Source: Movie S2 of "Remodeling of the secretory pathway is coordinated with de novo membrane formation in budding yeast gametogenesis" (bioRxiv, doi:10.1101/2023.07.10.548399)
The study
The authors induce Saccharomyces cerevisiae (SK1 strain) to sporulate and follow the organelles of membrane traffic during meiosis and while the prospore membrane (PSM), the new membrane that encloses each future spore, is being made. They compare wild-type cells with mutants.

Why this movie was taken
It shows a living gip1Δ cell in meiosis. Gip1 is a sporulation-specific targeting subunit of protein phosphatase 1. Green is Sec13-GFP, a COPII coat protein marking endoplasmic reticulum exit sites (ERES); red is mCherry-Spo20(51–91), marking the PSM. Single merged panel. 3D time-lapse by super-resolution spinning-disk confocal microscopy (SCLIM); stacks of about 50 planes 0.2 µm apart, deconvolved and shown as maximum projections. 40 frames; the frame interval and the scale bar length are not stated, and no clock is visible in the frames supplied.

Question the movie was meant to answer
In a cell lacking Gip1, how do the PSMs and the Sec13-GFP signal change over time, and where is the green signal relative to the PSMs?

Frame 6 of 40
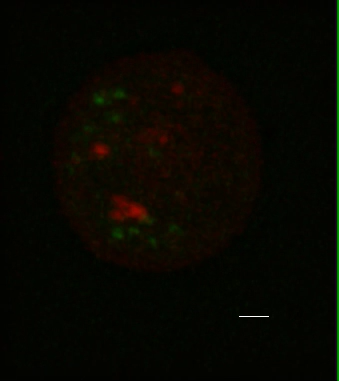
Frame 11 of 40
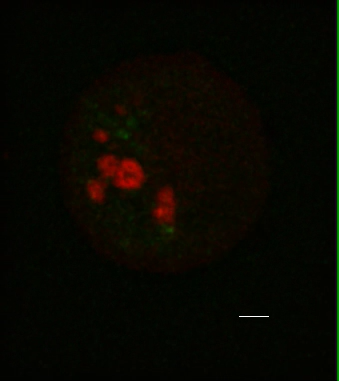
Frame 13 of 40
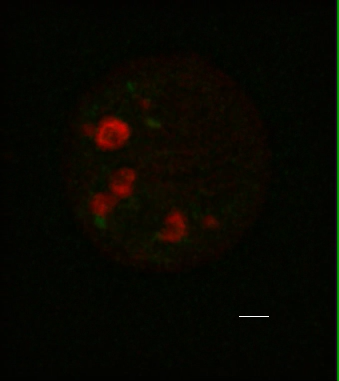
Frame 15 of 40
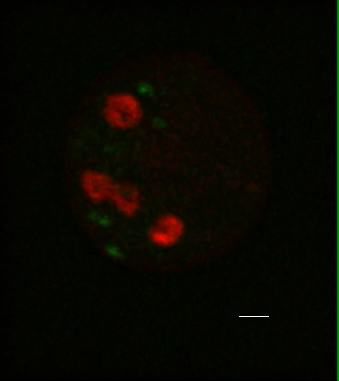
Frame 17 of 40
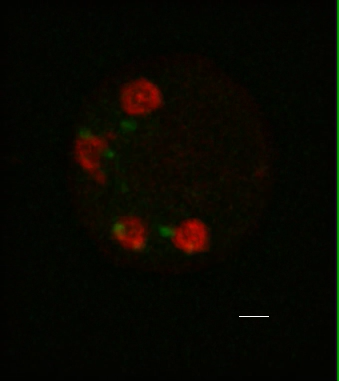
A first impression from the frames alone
Exit sites collapse during early membrane expansion, then return as a few large Sec13 bodies outside the membranes. Seen: many scattered Sec13 puncta thin out and nearly vanish by about frame 12, while the Spo20-marked membranes expand. Sec13 then returns as a few spots, often only two dominant bright ones by frames 30-31, outside the membranes. Known: COPII coat assembles and disassembles reversibly at exit sites. Inference: coat is lost and reassembled, so Gip1 may be dispensable for reassembly but needed for where it happens. An alternative is that the late large spots are consolidated, stalled coat reservoirs resembling stress-induced Sec bodies. Outside sites could then be bright without supplying cargo.

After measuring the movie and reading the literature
Without Gip1, Sec13 spots return, but not inside
In one filmed yeast cell lacking the phosphatase subunit Gip1, spots of the vesicle-coat protein Sec13 nearly vanish as the new spore membranes start to grow, then return with two dominant bright spots and no build-up inside the spores, whereas in the one filmed normal cell they return inside.

What cannot be settled comes first. Only one gip1-null cell was filmed (1 of 1 movie), as projections about 3 min apart. Whether the late Sec13 spots are new coat, gathered survivors, true exit sites or something else needs an ER marker, Sec16, FRAP and cargo in more cells. None of that can be done here.

Exit sites are where COPII coat gathers on the ER. In wild-type sporulating yeast they thin out in meiosis and return inside the new prospore membranes (PSMs). The first reader proposed that in this cell they collapse and return outside as a few large bodies.

The dip and return are real. Spot signal falls from about 11,400 in frames 3-6 to 2,556 at frame 12 while PSMs expand, then reaches about 30,000 in frames 26-33. Bleaching cannot make it rise. Total projected green also rises, so redistribution from a fixed pool is not shown. Two spots hold 78-86% of spot signal in frames 30-35. They are two- to three-fold brighter than early spots but hardly wider, and peak number does not fall, so 'large' and 'fewer' fail. Late spots overlap PSMs about as often as area predicts (10.8% of signal, 30 of 201 peaks, 13.9% of area). That shows no build-up inside, not exclusion; at frame 12 most of the faint remainder briefly overlaps a PSM.

The one wild-type cell loses its outside spots likewise, but 96-99% of its spot signal then lies over PSMs at frames 17 and 25, with occasional bright outside dots. The one sed4-null cell also ends with few bright spots, some outside.

Most of this is in the paper: the collapse, dots outside gip1-null PSMs (Fig 4A), a rebound in foci number (Fig 4C) and blocked Golgi and cargo return (Fig 5D,E). The movie itself is used only for absence inside. The block is not absolute: Fig S2B shows about 17% of gip1 cells with inside sites against about 1% in Fig 4B.

Is Gip1 dispensable for reassembly and needed for place? Only partly. Sec13 foci return, but Sec16 foci are present in only about 19% of gip1-null horseshoe cells (Fig 6F), so they may not be normal exit sites. That mismatch lies between different cells and tags and is untested. The nearest precedent is large reversible COPII structures in yeast sec12 and sec16 mutants, known here only through a paper that cites them.

I judge this a modest finding: a known kind of coat behaviour in a new setting, seen in one cell.

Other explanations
1. Surviving sites gather or fuse without full loss and new assembly (0.25). For: a faint remnant persists at the dip; three close spots at frames 27-29 become two bright plus one weaker at 30. Against: spot signal grows about 12-fold from frame 12 (about 6.5-fold from the frame 7-11 mean), mostly before frame 26, without falling peak number. Untested: identity cannot be followed at 3-min sampling.
2. Sec-body-like membrane-less reservoirs (0.08). For: starvation, bright foci, secretion not resumed. Against: authors reject it for yeast meiosis; Sec13 exchanges in sporulating cells (half-times 18.8 s MI, 26.5 s MII), not shown for gip1-null; Sec bodies contain Sec16, while most gip1 horseshoe cells lack Sec16 foci. Not tested directly.
3. Non-COPII Sec13, nuclear pore or SEA complex (0.07). For: core pore subunits are left outside spores. Against: expected in wild type too, where outside signal is low (inference). No marker tests it.
4. Focus, scaling or projection effects (0.05). Against: stacks cover the cell, background stable, red rises while green dips, the wild-type cell dips too. Total projected green does rise late, so some gain or depth effect is not excluded.

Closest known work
Nearest opened: the source preprint; same strain, markers and movie, already giving the collapse, the outside dots and the rebound in number. Left as new: the time course and brightening outside in this one cell, and the Sec13/Sec16 mismatch.
PMC4270098 (opened, passages): Drosophila Sec bodies, exit-site proteins gathered in starvation; differs in Sec16 content and lack of membrane. It also describes large reversible COPII structures in yeast sec12-4 and sec16-2 mutants (Shindiapina and Barlowe 2010, not opened, known only through this passage): same organism and loss of Sec16 function, but a vegetative conditional block.
PMC10184828 (opened; only introductory text returned): Sec16 and Sed4 localise each other, vegetative cells (abstract).
Abstract or title only: PMC10112967 (mammalian Sec bodies form by fusion), PMC6711709 (nuclear pore subunits sequestered in meiosis II), PMC10950332 (yeast ERGIC).
Nine searches gave no paper on Sec13 return outside gip1-null spores; they match only open titles and abstracts.

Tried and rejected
A check spot measures discarded (scale bar). 'Larger' rejected (FWHM 8.3 to 8.6-9.2 px). 'Fewer' as a drop in peak number rejected (peaks >25: 3.8 early, 4.3 late). 'Only two' as the mutant's norm rejected (Fig 4C). Depletion from PSM area not claimed (10.8% of signal, 14.9% of peaks, 13.9% of area). Simple redistribution of a fixed pool not supported (total projected green rises; non-spot green rises again in frames 34-40). gip1-specific loss rejected: the wild-type cell loses outside spots too. Fusion not tested: no reliable tracking at 3 min. Units not compared across movies. Wild-type inside/outside after about frame 39 not used, although it runs against the contrast at frame 47, because the mask shrinks as red fades.

